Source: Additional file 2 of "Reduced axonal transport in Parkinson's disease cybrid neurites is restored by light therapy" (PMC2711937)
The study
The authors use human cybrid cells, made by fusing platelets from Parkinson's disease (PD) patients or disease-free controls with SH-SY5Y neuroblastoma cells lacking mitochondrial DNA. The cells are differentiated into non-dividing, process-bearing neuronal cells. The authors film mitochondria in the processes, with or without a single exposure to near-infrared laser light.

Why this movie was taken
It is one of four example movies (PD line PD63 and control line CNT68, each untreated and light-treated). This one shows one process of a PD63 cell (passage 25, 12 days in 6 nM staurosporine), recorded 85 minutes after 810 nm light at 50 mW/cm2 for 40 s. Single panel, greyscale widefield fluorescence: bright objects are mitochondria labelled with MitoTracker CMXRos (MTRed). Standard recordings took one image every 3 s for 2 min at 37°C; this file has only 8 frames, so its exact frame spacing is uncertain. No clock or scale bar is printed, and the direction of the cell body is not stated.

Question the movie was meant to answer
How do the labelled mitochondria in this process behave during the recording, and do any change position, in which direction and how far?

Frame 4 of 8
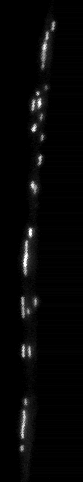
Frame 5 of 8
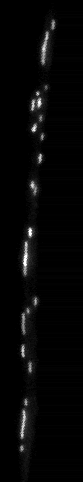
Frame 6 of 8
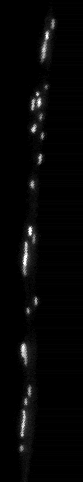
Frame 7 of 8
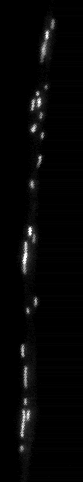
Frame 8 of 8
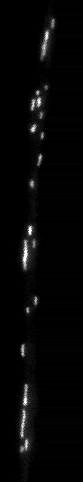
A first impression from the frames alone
The strand meets a docked mitochondrion nearly head-on and sidesteps it without stopping. In frames 2-5 the strand runs along almost the same line as the stationary rod ahead. In frame 6 its leading part emerges obliquely from beside the rod. In frames 7-8 it runs on a line shifted sideways by roughly one mitochondrial width and then overlaps the fixed dot. The notes infer passing on a permanently separate parallel track. The frames fit better with a lateral change made at the obstacle, with no lasting displacement of the rod. The step across this encounter is the strand's largest, so the docked organelle did not obviously slow it. Inference: several motors on a long mitochondrion could engage a neighbouring microtubule, or the track itself could curve around the rod. Blur and a small bend of the process leave this uncertain.

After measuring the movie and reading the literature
Moving mitochondrion bends past a parked one
In one nerve-cell process a long moving mitochondrion, heading almost straight at a parked one, ended up about two pixels to the side after overlapping it, but this happened once and the film cannot tell a change of track from a track that already curved there.

What is untested comes first: microtubules are unlabelled, sampling is nominally one image per 3 s, and no second organelle used this line. The cause cannot be settled here; the event is single.

The event itself is real. A long mitochondrial strand travels down the process at x 22.0-23.3 in frames 2-5, toward a stationary rod at 22.4-22.9. In frame 6 it overlaps the rod and its centreline climbs from about 23.3 to 25.0-25.4, at 0.174 px per row within the rod rows and flat just beyond. In frame 7 it is alone at 25.2. The net shift, 1.9 px, is about two thirds of a blurred width. Simulated straight strands over the rod do not reproduce the ramp. The rod shows no clear lasting displacement.

Several measurements speak against an evasive sidestep. The leading tip already leans (0.104 px per row) in frame 5, 10-18 rows before the rod. Successive frames place the strand at the same x in shared rows in frames 2-5, as on a fixed line, though frames 7-8 differ by 0.46 px. At its second near head-on meeting, with the dot in frame 8, the strand leans toward the dot; so the shift away occurs in 1 of 2 meetings. The other mover shifts 1.2 and 1.9 px per frame lower down, where the process bends, so this size of shift is not exceptional. Beside the rod, however, that mover stays within 0.6 px and the right process edge is constant, so local bending is probably only a contributor.

Inference: a track that already curves past the rod is likeliest (about 55%); a true track change at the obstacle is possible (about 25%).

'Without stopping' is only net progress between samples. The strand's largest step (31 rows) spans the encounter, but the box-marked mover also leapt from row 190 to 238 then, so uneven timing is possible although the montage stamps 3 s. That mover lingered beside a stationary dot in frames 3-5.

Of three other movies, one (S4) has a mover 1.5 px off its chord beside a dot, then back; S3 has one separate-lane pass; S1 has none. No lasting shift recurs.

The source paper rings this strand in Fig 1 but discusses only speed and distance. Off-axis passing is known for vesicles (PMC5482975), and slowing at parked mitochondria in zebrafish (PMC6579510). This is one ordinary example of a known kind.

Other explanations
1) Lateral change made at the obstacle (switch to a neighbouring microtubule, or rolling around one). FOR: slope highest in the rod rows and flat after; known for vesicles (PMC5482975). AGAINST: lean precedes the rod; at the second head-on meeting the strand did not sidestep; S4's mover returned; no microtubule label. About 25%.
2) Bend of the whole process. FOR: the short strand shifts up to 0.6 px here, and 1.2-1.9 px per frame further down where the process bends. AGAINST: constant right edge and nearly straight second lane at the rod. Left edge could not be measured. Main cause about 10%; a contributor is likely.
3) Steric deflection of a flexible strand and/or a small nudge of the rod. FOR: rod left edge 0.3-0.5 px left in f6. AGAINST: biased by strand light; the strand did not return. About 8%.
4) Blur, saturation or subtraction artefact. AGAINST: a check, and f7 where the strand is alone. About 2%.
5) Permanently separate straight parallel track (the earlier notes). AGAINST: strand x 23.3 to 25.2. Rejected for this strand; fits the short strand.

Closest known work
Nearest opened: PMC5482975 (passages read): endolysosomes shift off-axis around a microtubule when passing an obstructing vesicle (all six cases) and switch at intersections. Same: lateral change at an obstacle. Different: vesicles, 3D tracking, labelled microtubules, often pausing; it warns that 2D trajectories alone are unreliable for off-axis motion.
PMC6579510 (passages read): mitochondria passing stationary mitochondria in zebrafish axons spend more time stationary or slow; same encounter, no lateral profile in the passages read.
PMC6823667 (review, passages read): lists microtubule switching as a way round crowding and cites Che et al. 2016, not available to open.
PMC10645962 (passages read): cargos detour at roadblocks.
Left as new: only one measured lateral profile of a mitochondrion passing another in a human cybrid process.

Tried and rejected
Process midline: left edge clipped to black. Two-component fit of f6: depends on assumed rod shift. Uneven-timing test by decorrelation of static regions: inconclusive. S4 first read as a swing of about 2 px and as starting in f2; the chord test reduces it to -0.15 px (f2) and -1.46 px (f3). Earlier wording 'three or more times steeper than before' replaced by measured slopes. Micrometre conversion not attempted: no calibration in the file.

